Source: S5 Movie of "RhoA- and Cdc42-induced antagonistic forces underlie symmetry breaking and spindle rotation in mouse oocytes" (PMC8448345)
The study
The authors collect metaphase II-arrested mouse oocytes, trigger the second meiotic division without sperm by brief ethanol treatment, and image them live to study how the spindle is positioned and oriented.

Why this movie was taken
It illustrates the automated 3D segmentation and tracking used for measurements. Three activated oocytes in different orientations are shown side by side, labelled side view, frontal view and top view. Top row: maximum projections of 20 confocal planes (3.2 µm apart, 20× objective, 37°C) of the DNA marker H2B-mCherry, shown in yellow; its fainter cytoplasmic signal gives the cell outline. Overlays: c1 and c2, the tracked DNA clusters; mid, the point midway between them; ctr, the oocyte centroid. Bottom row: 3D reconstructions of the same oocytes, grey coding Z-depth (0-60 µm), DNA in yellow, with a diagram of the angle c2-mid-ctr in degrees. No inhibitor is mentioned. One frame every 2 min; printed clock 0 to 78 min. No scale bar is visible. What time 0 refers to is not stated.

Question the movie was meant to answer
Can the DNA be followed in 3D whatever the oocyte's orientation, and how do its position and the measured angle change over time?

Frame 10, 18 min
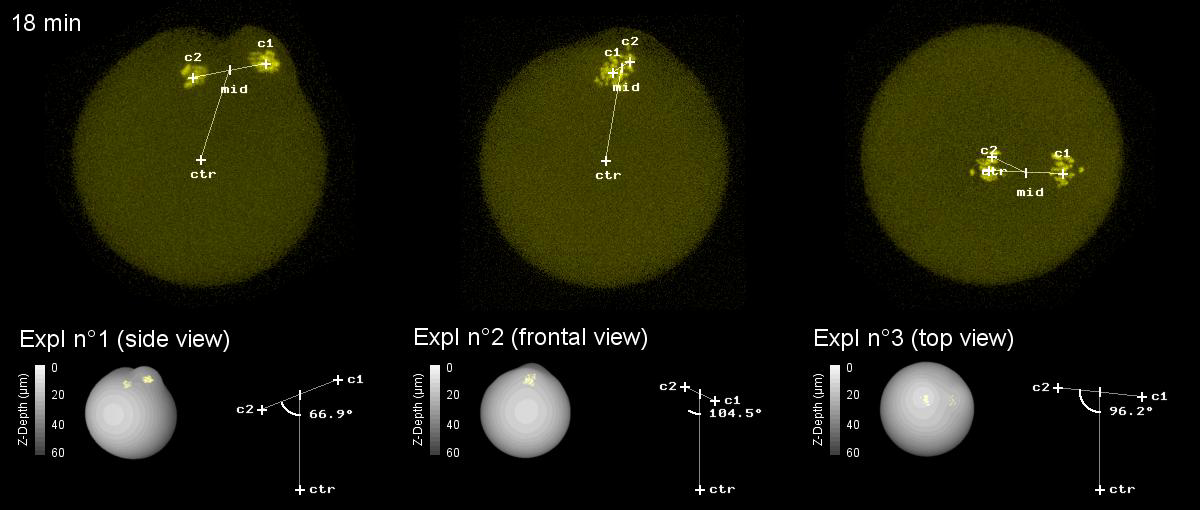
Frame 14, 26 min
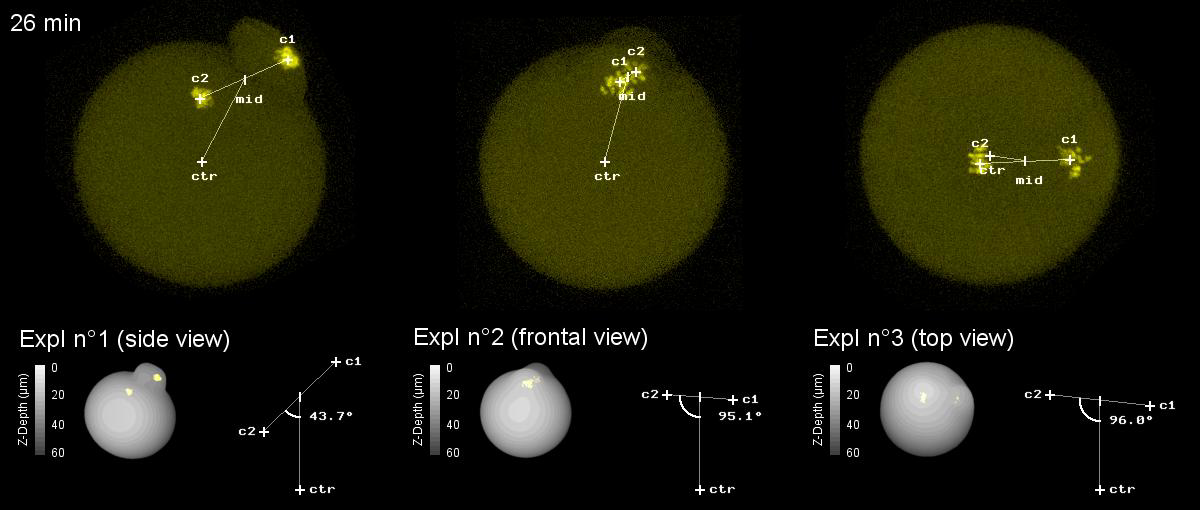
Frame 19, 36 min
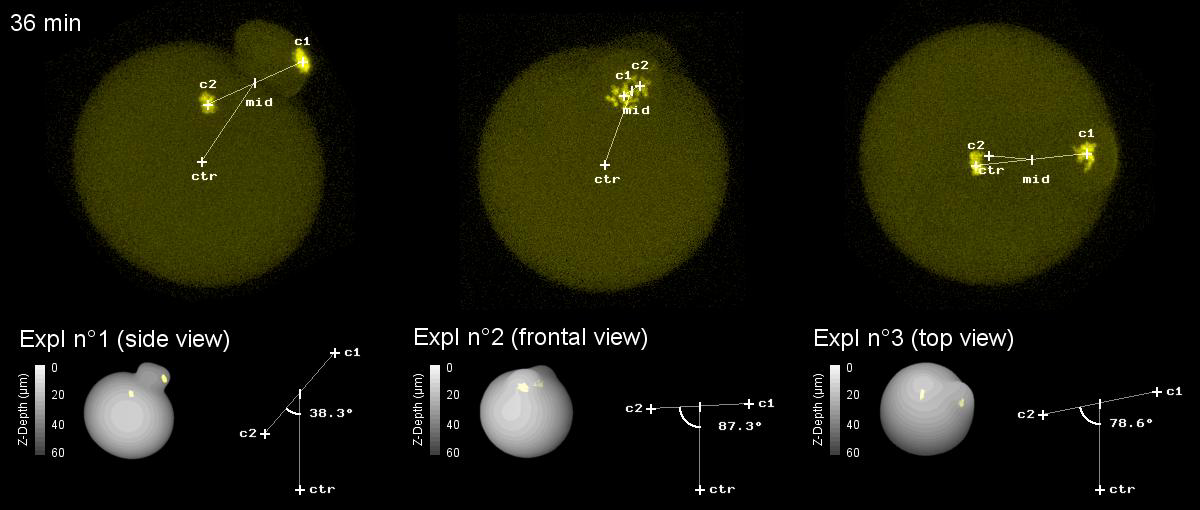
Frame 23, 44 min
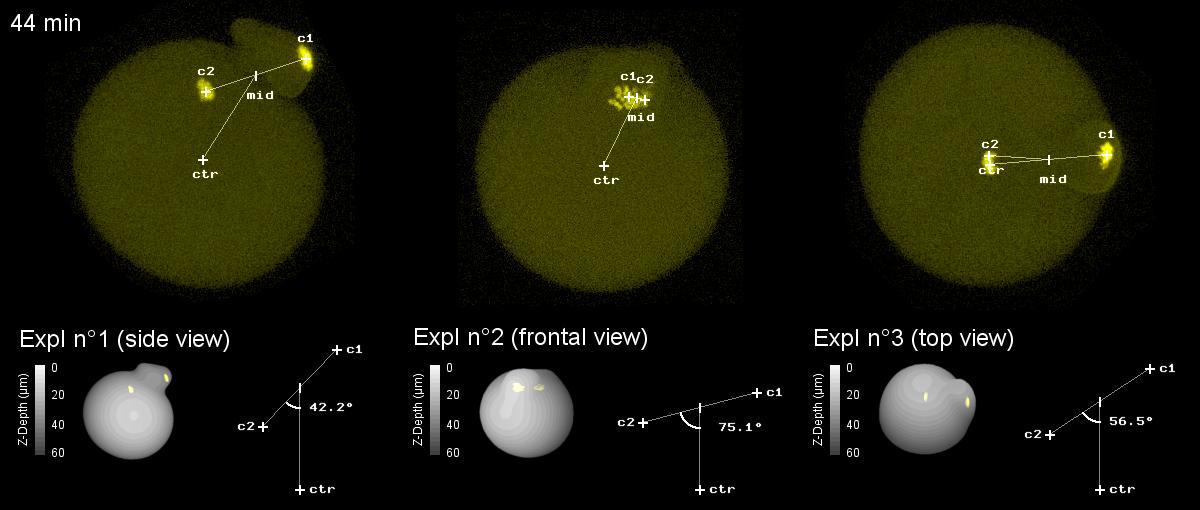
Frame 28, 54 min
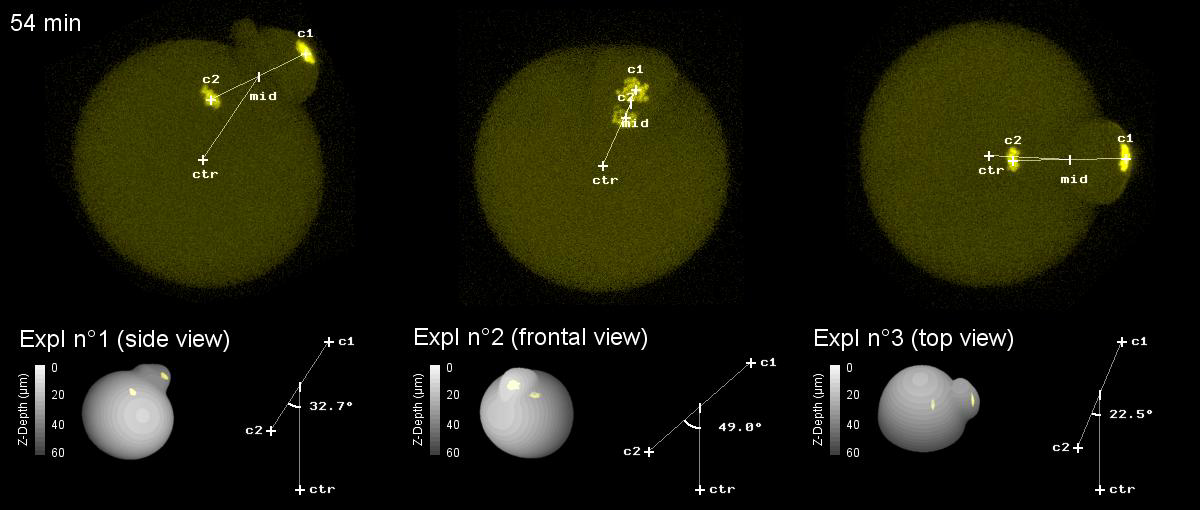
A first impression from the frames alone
Anaphase proceeds through a turning pause, then rotation starts late at a similar pace. Frames: oocyte 3 reads 95.9, 92.6, 96.2, 96.1, 96.0, 96.3 and 96.0° from 14 to 26 min while its sets keep parting. It then passes 91.6° at 28 min and reaches 22.5° at 54 min, at up to about 3-4° per minute. Oocyte 1 falls from its first reading, and also runs at about 3° per minute once under way. Separation alone therefore does not turn the axis. Inference: a balanced state, with both sets equally held at the cortex, persists until a symmetry-breaking event, after which a stereotyped process runs. A variable wait with a similar speed suggests a threshold or instability rather than a gradual force. Known: one-sided contractility and actin-cap protrusion accompany rotation in activated eggs.

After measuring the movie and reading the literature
Variable wait before the egg's spindle turns
In some activated mouse eggs the two sets of chromosomes move most of the way apart before the spindle turns, but the source paper already measured this variable wait in 70 eggs and explains it as an unstable balance that tips.

After activation, the mouse egg's two sister chromatid sets part along a spindle lying parallel to the surface, and the spindle must then turn so that one set enters the polar body. The first reader noticed that in oocyte 3 the sets part without turning, that turning starts late, and that it then runs at a pace like oocyte 1.

Two limits come first. The plateau cannot be re-measured from a full-depth stack, and the 'similar pace' did not hold: peak speeds in six control eggs are 1.6-3.7 deg/min, three of them projections.

The delay itself is real. Oocyte 3 reads 92.6-96.3 deg from 14 to 26 min, then 91.6 at 28 and 22.5 at 54 min. Meanwhile separation rises from 60 to 101 px and the midpoint moves toward the centroid, 106 to 89.5 px. Frames are not repeated, and a constant centroid-depth error would move the level by 5-11 deg but the plateau's slope by under 3 deg.

It is common but not universal. When separation had reached 80% of its maximum, four of six control eggs had done 10% or less of their turn; oocyte 1 had done 61% and oocyte 2 35%. One PLK1-inhibited egg separated and never turned. Oocyte 2 and the late S6 egg creep before speeding up, so growth of a small offset fits better than a discrete event. The cause is untested here, since this movie shows only DNA.

The source paper already has this. It aligns eggs by separation, shows that rotation curves shift while separation curves coincide, and gives a right-tailed onset distribution in 70 eggs (Fig 1D-H). Its model balances attraction of each set to its own cortex against furrow ingression; more symmetric eggs wait longer, and delayed eggs ingress more deeply (Fig 7; S6 Fig). Fig 2F-G gives the inhibitor control in 35 eggs. Fig 4C follows F-actin over both sets in one egg whose angle stays near flat for 30 min, part of the check the first reader proposed. An earlier paper, opened in part, had already shown segregation continuing with rotation blocked.

What remains is whether turning speed is independent of waiting time. I found no per-egg plot of it, the authors call the dynamics not tightly controlled, and six eggs cannot settle it. The finding is a correct rediscovery of the paper's main result, with 'stereotyped pace' and 'event' over-read.

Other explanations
1. Discrete trigger after a wait (such as local RhoA or protrusion collapse): about 10%. For: oocyte 3 goes from 96.0 to 91.6 between two frames; S1 Fig D shows collapse as a distinct late step in one egg. Against: oocyte 3 then moves only about 1.2 deg/min until 34 min; oocyte 2 and S6 late creep first. 
2. Depth artefact of the top view: about 3% for the delay, much higher for the exact 96 deg level. For: constant centroid-depth error moves the level by 5-11 deg; my depth reconstruction gave 81-93 deg against 96 read. Against: a constant error changes only 1.2-2.9 deg over the plateau, and side-view eggs show the delay. A time-varying depth error is not excluded for oocyte 3 alone. 
3. Delay set only by furrow depth: about 5%. For: midpoint moves inward during the plateau. Against: onset spreads to about 65 min after eggs are aligned by separation (Fig 1G). 
4. Gradual force starting with separation in every egg: about 2%. For: oocytes 1 and 2 had turned 61% and 35% by 80% separation. Against: 4 of 6 eggs had not. 
5. Stereotyped speed independent of wait: not supported by 6 eggs (2.3-fold range), with mixed 2D and 3D angles.

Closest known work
Nearest, opened: PMC8448345 (source paper): same delay, same measure, same instability explanation, n = 70, plus actin over both sets in one egg. Left as new: only whether turning speed is independent of wait, which my 6 eggs do not support. 
PMC3179692 (2011, opened by keyword): activated mouse eggs; cap protrusion plus unilateral midzone furrow rotate the spindle; myosin inhibition leaves it parallel after segregation. Same: segregation separable from rotation. Differs: no onset distribution or instability in the passages read. 
Wang and colleagues, reference 32 of the source paper (not opened, not returned by search; known only through): asymmetric flows and spontaneous symmetry breaking. 
PMC6168559 (abstract opening only): meiosis I anaphase spindle migration; related, not the same.

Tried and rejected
Logistic fits to oocytes 1 and 2 gave meaningless onsets (-8 and +7 min) with unconstrained asymptotes, and the S6 late fit did not converge meaningfully; windowed slopes and the fraction turned at 80% separation were used instead. The oocyte 3 depth reconstruction from projected versus 3D length missed the plateau reading by up to 15 deg and was replaced by the effect of centroid depth on the centroid direction alone. S7 used the panel centre as cell centre; clustering failed in early PLK1-inhibited frames (excluded before 22 min) and in one spin frame at 56 min. Repeated frames: rejected.

